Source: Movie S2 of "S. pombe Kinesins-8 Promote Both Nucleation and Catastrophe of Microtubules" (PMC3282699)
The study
The authors purify the S. pombe kinesin-8 motors Klp5 and Klp6 from bacteria and test how they act on microtubules in vitro, and also image microtubules in living yeast lacking either motor.

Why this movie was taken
It is part of the basic characterisation of the motors. There are no cells: a glass surface is coated with Klp6 440 His (motor domain plus putative coiled-coil dimerisation domain, no tail), and taxol-stabilised, rhodamine-labelled pig brain microtubules (red) are placed on it with ATP. The microtubules are polarity marked: a more intensely stained seed marks the minus end. Single panel, fluorescence microscopy, 25°C. The caption gives 1 frame per 40 s; the printed clock runs from 440 to 1770 s and does not fit this interval exactly, so use the clock. Pixel size 0.130 µm (field about 33 µm wide if not rescaled); the length of the white scale bar is not stated.

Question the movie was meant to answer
Do microtubules on a Klp6-coated surface move, and if so, how are they oriented relative to their marked ends?

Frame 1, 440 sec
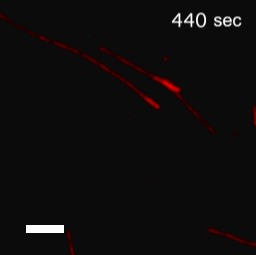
This is a gliding assay, in which purified Klp6 motors are fixed to glass and anything they do shows up as movement of the microtubules they hold. Klp6 440 keeps the motor domain and a putative dimerisation coil but lacks the tail. Each head should bind tubulin, hydrolyse ATP and step along the lattice; because the motor cannot travel, the microtubule slides the opposite way. A plus-end-directed motor would therefore drive microtubules with their minus ends leading, and a minus-end-directed motor would do the reverse. Many kinesin-8s also shorten microtubules in other work, but taxol opposes depolymerisation here, so transport should be easier to isolate.

At 440 s several microtubules lie in focus along the glass, consistent with motor binding, although one frame cannot separate this from passive sticking or show gliding. The clearest carries its bright minus-end seed at one tip, with a long, dimmer plus-end extension running out of view, so seed-first movement would indicate plus-end-directed Klp6. Its neighbour has dim lattice on both sides of a thick bright segment, with a slight offset and bend there. This may be two overlapping microtubules or one seed extended at both ends; if they are separate, independent movement should pull them apart.

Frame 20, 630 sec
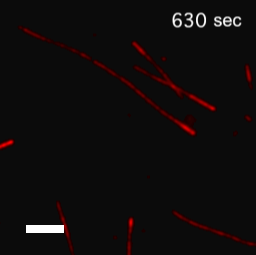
Klp6 is actively moving microtubules: every filament in view has slid along its own axis, while small specks on the glass stay put and neighbours travel in opposite directions, which rules out stage drift or flow. The long microtubule advances with its bright seed in front and its dim plus end trailing into view. It covers roughly 5 to 6 µm in 190 s, or about 30 nm/s if the stated pixel size holds.

The thick bright segment was two overlapping microtubules, not one seed extended at both ends. They slide past each other in opposite directions, each seed-first, so seed orientation sets the direction. Minus-end-leading transport means the anchored heads walk toward plus ends.

Two other microtubules lead with dim ends, but they remain partly out of view and show no clear seed, so they cannot yet be scored. Both members of the pair, still crossing near their plus ends, are visible from end to end and keep their lengths of about 12 and 10 µm, so gliding occurs without detectable shortening, as expected with taxol.

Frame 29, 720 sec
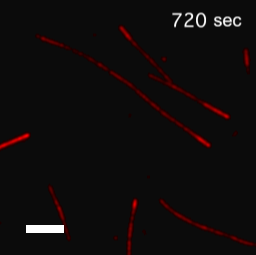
Klp6 keeps sliding the microtubules with their minus ends in front, and more of them can now be scored. The filament at the near edge and the short one beside the pair both lead with a bright end and trail dimmer lattice, as the long microtubule and the crossing pair still do. The filament near the scale bar is now entirely in view but has no distinct bright tip, so its polarity stays ambiguous.

Short and long microtubules all advance about 2 to 2.6 µm in 90 s, or 22 to 29 nm/s. This suggests that the motors' stepping rate, rather than filament length or motor number, sets the speed. The long microtubule's two ends move equally, so it does not measurably shorten.

The pair's plus-end tail has been drawn back to the crossing without stalling either filament. Some leading tips veer, probably because a free tip fluctuates thermally until the next motor captures it.

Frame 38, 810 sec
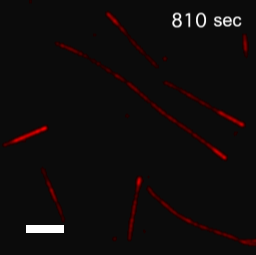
Klp6 keeps walking toward plus ends, carrying the microtubules seed-first. The crossing pair has now completely separated, each plus-end tail clearing the other filament with no visible bending, stalling or change of length. The two were therefore overlapping on the surface rather than firmly crosslinked. This fits a motor fragment without its tail, since in other kinesin-8s the tail provides a second microtubule-binding site, although this movie cannot test that.

Two more seeded microtubules are now visible from end to end. The one with a long seed and the one approaching the curved filament both trail dim plus ends, strengthening the polarity result. Speeds remain about 20 to 30 nm/s, and filaments visible at both times move equally at their two ends, so lattice is transported without measurable loss.

The filament near the scale bar is brightest near its middle, perhaps a seed extended at both ends, so its polarity remains unscored. The curved filament also still leads with a dim tip. At its trailing side a second strand has appeared, probably another microtubule gliding in.

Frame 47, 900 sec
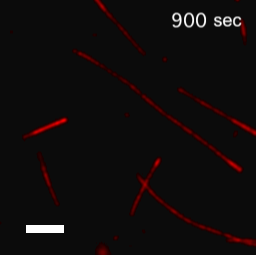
Klp6 carries the short seeded microtubule across the curved filament without stopping either one. Its seed met the curved filament's tip and blurred out of sharp focus, then reappeared sharp on the far side, still leading but on a more oblique path. The seed end probably rode over the other microtubule, lost its motors and swung free above the glass until heads beyond the crossing recaptured it. Motors still holding the trailing lattice would have kept pushing throughout. Its length is unchanged, and it advanced about 3 µm in 90 s, so the obstacle redirected it without an obvious cost in speed. The curved filament's dim tip also passed the crossing.

The other measurable microtubules move at roughly 22 to 31 nm/s, and those fully in view keep their length. The strand at the curved filament's trailing side now has its own advancing tip, supporting a separate gliding microtubule. That tip shows no clear seed, so its polarity remains unscored.

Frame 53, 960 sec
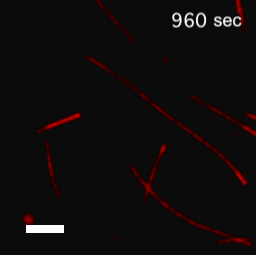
Klp6 keeps transporting microtubules at roughly 22 to 33 nm/s, but its grip on the shorter ones now looks sparse. The unscored filament near the scale bar kept advancing while its whole length shifted about 1 µm sideways and bent. The short seeded filament's tail also left its track as it neared the end of the crossing. Probably only a few heads hold each one, so when some release, unheld segments swing by thermal motion until recaptured. In contrast, the long microtubule's body follows its own path behind a newly veering seed, as expected with many attachment points. The curved filament's dim tip swung to one side and back while gliding, supporting the idea of a free, fluctuating tip.

The curved filament and its crossing partner now show both ends, confirming two separate microtubules. Neither has a clear terminal seed, so their polarity stays unscored. A bright tip leads another microtubule entering near the departing seeded one, probably another minus end leading. No filament measurably shortens.

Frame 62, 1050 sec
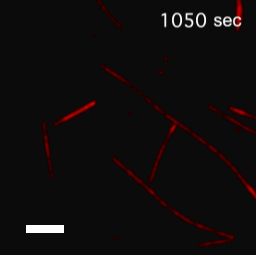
Klp6 keeps sliding every measurable microtubule at roughly 25 to 33 nm/s. Apparent pauses come from repeated images, not motor stalls. The bright tip entering beside the departing seeded microtubule now shows dim lattice behind it, upgrading the earlier "probably" to another minus end leading. These two neighbours pass in opposite directions, each seed-first, so seed orientation again sets direction.

The short seeded microtubule has drawn its plus end clear of the curved filament without measurable shortening. Its seed now touches the long microtubule, but it has not yet crossed.

The curved filament's leading segment left its old line, shifting almost 1 µm sideways and straightening. The filament near the scale bar also straightened, and the long-seeded one turned by several degrees while advancing. Probably heads let go near a tip, bending stress relaxed, and new heads captured the filament on a new heading. The curved filament and its partner have slid from a crossing into a V, with their trailing ends nearly touching.

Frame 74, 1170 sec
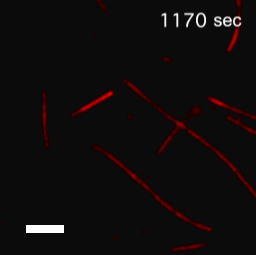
Klp6 pushes the short seeded microtubule over the long one, and this second crossing strengthens the idea that a seed can ride up off the glass. The seed first overlapped the long filament, then emerged beyond it, and has now blurred into a disc while the tail and nearby filaments stay sharp. The minus end is probably tilted up and fluctuating, not yet recaptured. The tail still advances about 33 nm/s, so heads on the near side must keep pushing. Its slightly shorter outline is better explained by tilt than by loss of tubulin. The curved filament's dim tip has also blurred, probably another free tip.

A newly exposed dim tail behind the bright tip entering at the far edge adds one more minus-end-leading microtubule. Other filaments glide at roughly 21 to 33 nm/s without measurable shortening. The curved filament and its partner have separated, so their close trailing ends were not firmly joined.

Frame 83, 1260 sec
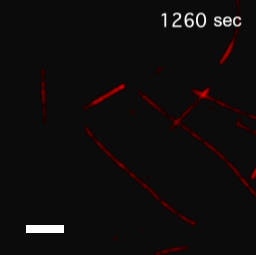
Klp6 recaptured the short microtubule's tilted seed: it sharpened beyond the long filament, and the outline regained roughly 0.5 µm, supporting tilt over tubulin loss. The seed then met another seeded microtubule nearly tip to tip, and the two now form an X, each minus end projecting past the other. Both kept gliding, so motors on the glass pushed them through a third crossing. The short filament's outline is again about 0.7 µm shorter than at 1230 s, but this time the change is at its plus-end tail, which had blurred beside the long filament while the seed advanced steadily. The tail has probably lifted as it climbs over the long filament, although a small loss of tubulin cannot be excluded.

A roughly 1 µm fragment pivoted by well over 45° while moving about 1.8 µm. It had been a fixed round speck since the first frame and took on this rod shape only at 1170 s. It may be a short microtubule that stood on end and has now lain down, unless a second piece landed there. Probably only one or two heads hold it, allowing it to swivel yet still be driven forward.

The curved filament's blurred tip was also recaptured, on a steeper heading, with no measurable shortening. Most filaments glide at about 20 to 34 nm/s. A new bright tip has entered beside the long microtubule, but its polarity cannot be scored until its lattice shows.

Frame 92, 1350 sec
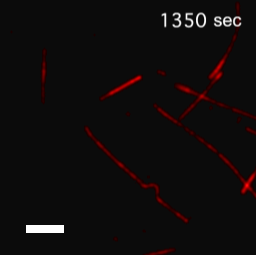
Klp6 is now pushing a microtubule against an obstruction, which reveals that the motors generate compressive force. The curved filament's front half has stopped, its tip and speckles fixed in place. Its rear end first barely moved, then advanced about 1 µm as a kink behind the stalled part grew into a loop. The loop holds roughly 1 µm of extra contour, matching that advance, so the lattice buckled without measurable shortening. Probably an inactive motor or a surface defect pins the front while active heads drive the rear, and the least-held stretch bows out. The other large filaments still glide at about 25 to 30 nm/s, so the stall is local.

The short seeded microtubule's outline regained almost 1 µm as its plus-end tail drew clear of the long filament, making a lifted tail more likely than tubulin loss. Its seed kept about 30 nm/s throughout and now lies beside that of an oncoming microtubule, each trailing a dim plus end. The bright-tipped newcomer has begun to cross the long microtubule. The 1 µm fragment swivelled again with little net travel, supporting attachment by very few heads.

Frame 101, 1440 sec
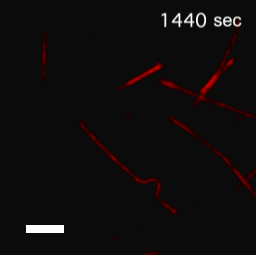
Klp6 has restarted the curved filament's stalled front, which supports local pinning rather than motor failure. The tip stayed fixed until about 1400 s, then advanced roughly 1 µm. Its rear advanced nearly 2 µm, feeding about another 0.8 µm into the buckle. Probably the pin released, and heads on both sides now move at similar speeds, so the loop persists without pulling straight.

The short seeded microtubule and its oncoming neighbour slid past each other at about 25 to 28 nm/s, each seed-first. The oncoming seed now overlies the short lattice almost antiparallel, yet neither stalls, giving no sign of firm crosslinking.

The seeded microtubule from the third crossing blurred at its seed and then sharpened as its body advanced, consistent with lifting and recapture. The bright-tipped microtubule crossing the long one blurred beyond it and has nearly vanished, probably lifted out of focus, although breakage cannot be excluded; the long lattice beneath it stays sharp. The 1 µm fragment shrank to a dot and swivelled with little travel, as expected on a single-point tether, until the long-seeded microtubule reached it.

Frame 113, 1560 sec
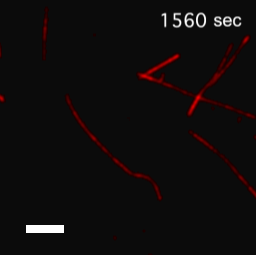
Klp6 now draws the buckled microtubule out. Its front advanced about 3.7 µm while its rear advanced about 2.6 µm, so the tight loop has opened into a shallow bend at unchanged contour length. The earlier view that the loop would persist was too static: freed front heads probably pull out slack while weakly held lattice behind them releases and relaxes elastically.

The antiparallel pair has largely slid past each other at about 25 to 29 nm/s, each seed-first, leaving mainly dim tails overlapped. The oncoming seed also crossed the seeded microtubule from the third crossing without stalling, and that microtubule's own seed has reached the long-seeded filament's trailing end.

The 1 µm fragment swivelled onto the side of the third-crossing microtubule, then stayed fixed from about 1500 s as that lattice slid by. It is therefore probably held to the glass rather than crosslinked to the lattice. The filament that was crossing the long microtubule disappeared, tail included, after a brief blurred disc along its heading, probably by detaching into solution. Other filaments glide at about 21 to 27 nm/s.

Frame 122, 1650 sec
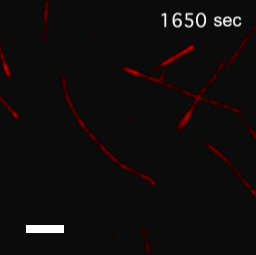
Klp6 continues to pull the buckled microtubule straight. Its front advanced about 2.5 µm and its rear about 2.2 µm, nearly flattening the bend at unchanged contour length. Front and rear speeds are now similar, so probably no pin resists the motors and elastic stiffness helps remove the remaining curve.

The antiparallel pair has almost completely cleared, with only the plus-end tips still side by side. Beyond the third-crossing microtubule, the oncoming seed bent to one side, then swung back and blurred while its tail kept advancing at about 29 nm/s, as expected of a free minus end pushed by motors behind it. The third-crossing microtubule's own seed passed the long-seeded filament's tail without stalling.

The 1 µm fragment pivoted toward the long-seeded microtubule and back without being carried off by either filament. It therefore behaves as a swivelling tether on the glass rather than a rigidly fixed rod.

Two microtubules at the far edge now show dim lattice behind bright leading tips, adding to the minus-end-leading count. Two new dim-tipped entrants show no seed and stay unscored.

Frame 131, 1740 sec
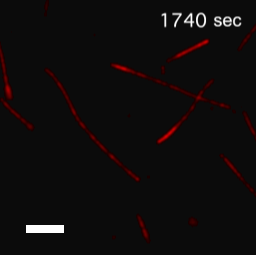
Klp6 recaptures the oncoming microtubule's lifted seed beyond the third-crossing filament. The seed sharpened by 1680 s and kept gliding, while its tail advanced at about 31 nm/s and the outline regained about 0.3 µm, again favouring tilt over tubulin loss. The antiparallel pair has fully separated, leaving about 5 µm between the plus ends, so no lasting crosslink held them.

The formerly buckled microtubule's rear straightened, but its free front swung onto a new heading and gave it a gentle S shape. Its contour length is unchanged, so motors beyond the freed tip probably captured it at a different angle.

The third-crossing microtubule moves at only about 18 nm/s at both ends, while the tail of the filament that started near the scale bar, now leaving the field, makes nearly 40 nm/s. That spread weakens my earlier claim of a nearly uniform speed; local motor activity or drag may contribute.

The 1 µm fragment came off the third-crossing microtubule's side, shrank to a dot and lengthened again, supporting a swivelling tether. The short filament fully entering from below also changes angle and shows no clear seed, so it stays unscored.

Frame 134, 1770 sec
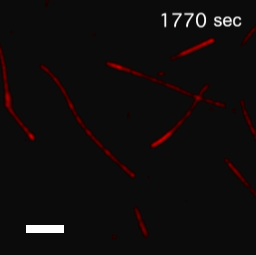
Klp6 still drives the microtubules with their minus ends leading to the end of the record, so the fragment is a plus-end-directed motor. Most filaments advance about 20 to 37 nm/s over this 30 s step, with no measurable shortening of those fully in view, although the interval is too short to rank individual speeds.

At the far edge, two seeded microtubules heading the same way now meet: the rear one's seed reaches the front one's trailing plus end. The front seed has sharpened and swung almost 1 µm sideways onto a steeper heading, probably because motors recaptured a lifted tip. The pair looks continuous, but overlap is likelier than end-to-end joining, which one image cannot exclude.

The 1 µm fragment rotated by about a right angle while moving only about half a micrometre, again suggesting a swivelling tether. The formerly buckled microtubule keeps its gentle S shape, its rear following the front's redirected path.

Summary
Klp6 440 heads fixed to glass use ATP to walk along taxol-stabilised microtubules, and because the motors are anchored, the microtubules glide the other way. At 440 s several filaments lay on the surface. By 630 s all had moved along their own axes, with neighbours going in opposite directions past stationary specks. Most glided at about 18–35 nm/s to 1770 s by the printed clock. The stated pixel size makes the scale bar 5 µm, which supports the distances. Time is less certain: a new image appears every 30 s of clock, and the caption's 40 s would lower every speed by a quarter. The long microtubule's seed covered about 13 µm between 440 and 900 s.

Microtubules crossed repeatedly without stalling (about 900, 1170 and 1260 s). An overlapping pair separated by 810 s and an antiparallel pair by 1740 s, so neither was lastingly crosslinked. Leading tips swung or blurred and then sharpened, probably lifting off before motors recaptured them. One filament blurred while crossing the long microtubule and was gone by 1470 s, probably detached. One curved microtubule stalled in front and buckled around 1350 s, restarted after 1400 s and had largely straightened by 1740 s. No fully visible filament showed clear, lasting shortening. The one that started near the scale bar looked about 0.5 µm shorter by 1560 s, but its lattice had also faded, so real loss is not established.

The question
Yes: microtubules move on Klp6, and every one with a clear terminal seed moves seed-first, so minus ends lead and the anchored motor walks toward plus ends. The movie answers this clearly in direction. The 440–630 s frames show the long microtubule's seed leading and two overlapping microtubules sliding oppositely, each seed-first. The 900, 1170, 1560 and 1770 s frames repeat this for several others, including the long-seeded filament and the antiparallel pair. The opposing directions rule out flow or drift. The main limit is that some filaments, including the curved one and the one starting near the scale bar, show no clear terminal seed and cannot be scored. There is also no control without ATP or motor.

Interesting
1. Motors pushed a pinned microtubule into a loop (1350 s), and it later straightened without losing contour length. Klp6 therefore exerts compressive force. I am confident of the buckling, but the cause of pinning (inactive motor or surface defect) is a guess. Optical trapping and varied fractions of inactive motors would test this.

2. Leading tips blurred at crossings and elsewhere (1170, 1440 s), a plus-end tail blurred at 1230 s, and a 1 µm fragment, which had been a fixed speck until about 1140 s, moved briefly and then swivelled in place. Sparse motor attachment probably explains these; I am moderately sure. Varying Klp6 density and imaging height by interference microscopy, which has shown bound motors under gliding microtubules on kinesin (PMC6510761), should change and reveal tip lifting and swivelling.

3. The long-seeded microtubule kept its length, about 6 µm, within roughly 0.2 µm from 900 to 1770 s. Klp6 440 can thus transport without detectable depolymerisation here. Whether this reflects taxol, surface anchoring, the missing tail or Klp6 itself is unknown. Soluble full-length and truncated Klp6, with and without Klp5, could be compared on GMPCPP microtubules.

